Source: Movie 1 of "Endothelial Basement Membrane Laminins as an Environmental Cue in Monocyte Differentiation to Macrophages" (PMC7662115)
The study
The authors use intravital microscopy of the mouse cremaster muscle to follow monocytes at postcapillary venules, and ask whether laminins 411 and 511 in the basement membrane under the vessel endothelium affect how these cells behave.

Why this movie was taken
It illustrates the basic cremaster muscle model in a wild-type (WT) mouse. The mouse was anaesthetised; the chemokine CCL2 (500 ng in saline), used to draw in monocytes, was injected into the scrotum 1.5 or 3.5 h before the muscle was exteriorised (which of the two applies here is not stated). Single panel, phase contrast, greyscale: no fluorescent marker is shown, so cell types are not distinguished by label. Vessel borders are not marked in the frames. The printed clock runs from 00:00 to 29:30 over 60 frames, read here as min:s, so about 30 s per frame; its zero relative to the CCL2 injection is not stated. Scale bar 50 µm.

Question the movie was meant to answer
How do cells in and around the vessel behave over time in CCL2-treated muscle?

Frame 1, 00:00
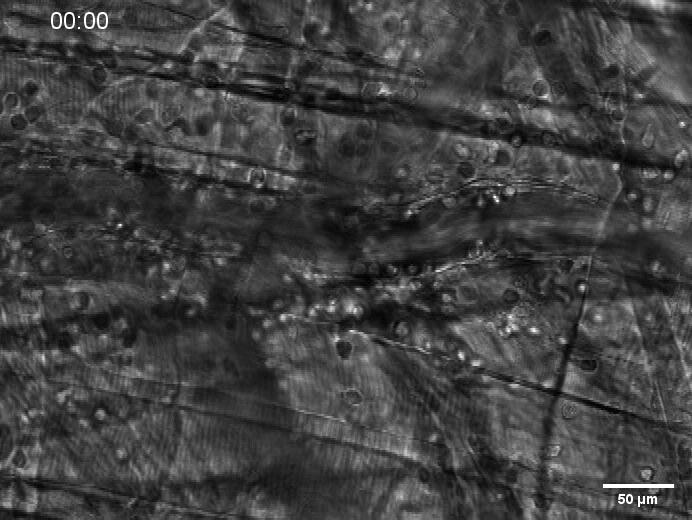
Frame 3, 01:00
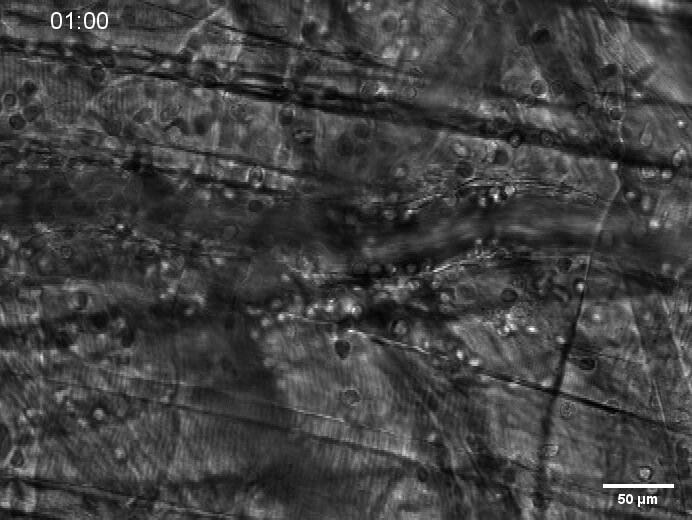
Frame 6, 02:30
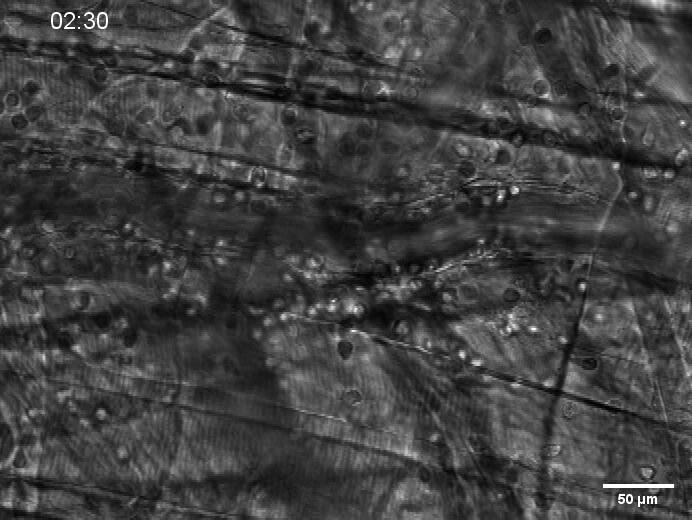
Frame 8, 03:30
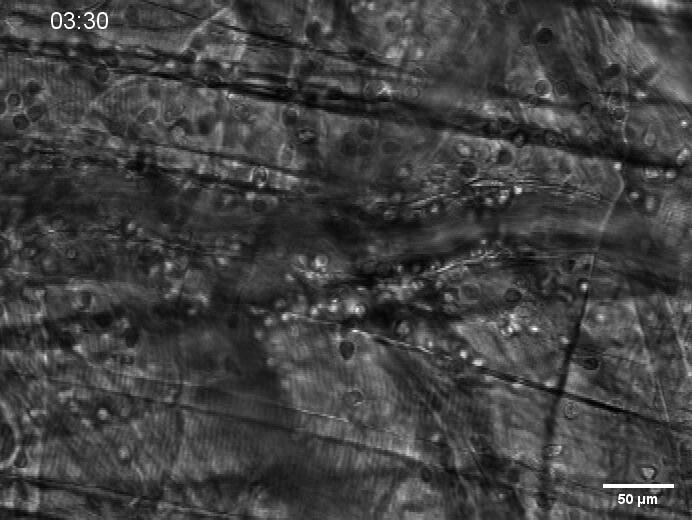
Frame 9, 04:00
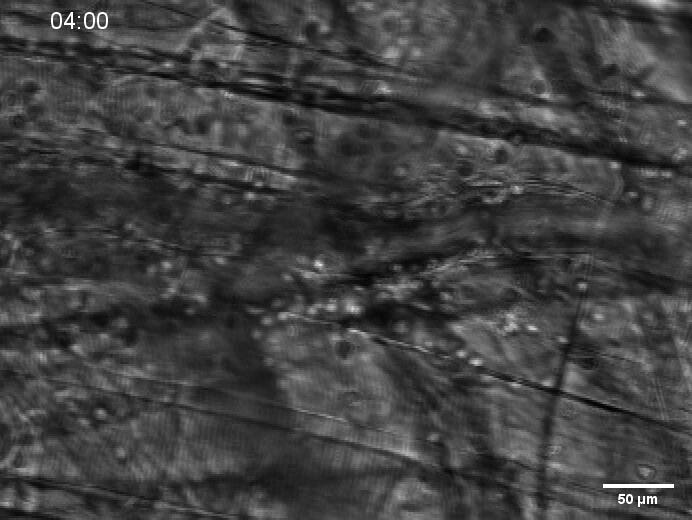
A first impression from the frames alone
One stretch of venule wall slows crawling leukocytes, so a seemingly stable cluster is a slow queue. Seen in the frames: the group looks fixed, yet crawlers join its rear near 09:30, 20:00 and 24:00 at about 5 to 7 µm/min and then slow to about 1 µm/min or less. The leading cell creeps until about 23:30 and then leaves at about 8 to 10 µm/min. Several different cells slow at the same place, which points to the local wall rather than to one sluggish cell. Inference: locally high ICAM-1/VCAM-1 or presented chemokine, low local shear, or a difference in the basement membrane beneath could cause it. Established knowledge: leukocytes in venules preferentially exit where laminin α5 is low, so a slowing site bears on the study's question. A geometric trap or mutual blocking between cells is also possible.

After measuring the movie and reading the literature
Crawling white blood cells join a creeping queue
A group of white blood cells that looks parked on a small vein's inner wall in fact creeps forward, gains cells at the rear and loses its front cell, but of four arriving cells only one was clearly followed slowing to a creep, and similar slow places are common along the vein.

The test that would establish a slowing site could not be completed: there is no stain, flow map or depth for this vessel. The test that could be run, tracking each arrival, was weak. Of four cells reaching the rear, one (J1) clearly falls from 4.9 to 0.7 µm/min; J2 slows but is lost; J3 either stops or runs on at 3.6, depending on which highlight is followed; J4 is still at 3-4.5 when the movie ends. A fifth cell, deeper in the lumen image, passes the same coordinate never below 4.9 µm/min.

What is real: the group is not fixed. After registration (residual ≤0.2 px) its members creep along the wall at about 0.4-2 µm/min, cells arrive at about 4-8 µm/min, and the leader departs from about 23:30 at 6-10 µm/min after more than 20 min of creeping. The pooled speed profile falls from about 5 to 1 µm/min between x 447 and 537, but it mixes long-term residents with arrivals.

Is the wall responsible? The leader is slow with nothing visible in front, and its follower does not speed up when it leaves, so blocking by the leader is not the whole story. Two of three cells deeper in the lumen image also creep near x 480-510 before accelerating. Yet the place is not special: 21 of 42 measurable bins are as slow, 17 elsewhere, two of two tracked arrivals slow on the lower wall, and one upper-left cell creeps and releases in the same minute as the leader. Rear cells lose speed about a cell diameter apart behind a near-stationary cell, so stacking probably contributes (inference). In Movie 2 one path of four slows from about 7 to 0.3 µm/min and resumes.

Adhesion, shear, geometry, transmigration and laminin are all untested as causes here. Low laminin is disfavoured: the source paper plots faster migration at laminin 511-low sites and reports accumulation in laminin-high vessels; my Movie 2 occupancy test points the same way but is inconclusive.

The paper does not describe this queue, but plots site-dependent speeds. Shared venular sites are established, mainly for neutrophils. I commit to patchy crawling with some stacking, about 60%: a new instance of a known kind. What is left as new is one wall cell resuming after a long creep, and that is a single cell.

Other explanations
1. Contact queue as the main cause for rear cells (about 20%). For: J1, J2 and one reading of J3 lose speed at differing x (about 475-500), about a cell diameter apart, behind a near-stationary ring cell at x 505. Against: leader slow with free wall ahead; follower not freed by its departure.
2. Bulge geometry or low shear (about 10%). For: the stretch is the crest of the upper-wall arch, and a lower-wall bulge is also slow; arrest at lumen expansions is published (PMC6008471). Against: slow bins also lie on straighter wall. Flow not measured.
3. Cells crossing or under the endothelium (about 10%, can coexist). For: spots become rings; subendothelial stays >20 min are known for neutrophils (PMC6456621). Against: the leader resumes along the wall at 6-10 µm/min; no exit followed. Focus changes can mimic spot-to-ring.
4. Low laminin α5 as the brake (<10%). Against: the paper finds faster migration at laminin 511-low sites. Movie 2 occupancy rises with laminin (rho 0.49 and 0.44, 33 bins per wall), but circular-shift tests do not settle it and the colour overlay may bleed.
5. Flow surge releasing the leader: a second cell about 230 µm upstream released in the same minute; lumen-texture proxies showed no step but were not validated, so cannot tell.
6. Drift or focus (<2%): excluded for the motion by registration.

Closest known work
Nearest: PMC7662115 (source, opened): same model, site-dependent crawling speed and luminal accumulation, as averages per laminin class. Left as new: following one group over time, with a front cell resuming after >20 min (1 cell).
PMC6456621 (passages opened): cremaster two-photon; successive neutrophils use the same entry and exit hotspots. Differs: neutrophils, scored by penetration.
PMC9672103 (passages opened): ≥3 neutrophils exiting one area, about 2 such hotspots per 300 µm of venule, mostly near mast cells. Differs: abluminal.
PMC8437435 (passages opened): junctional protrusions proposed to trap crawling neutrophils. Differs: mostly cultured endothelium.
PMC10503216 (passages opened): cites ICAM-1-high cells as adhesion hotspots; ICAM-2 aids crawling to them. Differs: in vitro.
PMC6008471 (passages opened): arrest at lumen expansions. Differs: capture from flow.
PMC3603207 (passages opened): leukocytes crawl to optimal junction sites.

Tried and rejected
Drift, focus and duplicated frames. Uniqueness of the stretch. Pure jam behind the leader. Low laminin as the brake. My earlier wording that several rear cells all slow about five-fold was withdrawn: it came from the pooled profile, and per-cell tracking supports it for 1 of 4. Flow-surge release could not be decided.

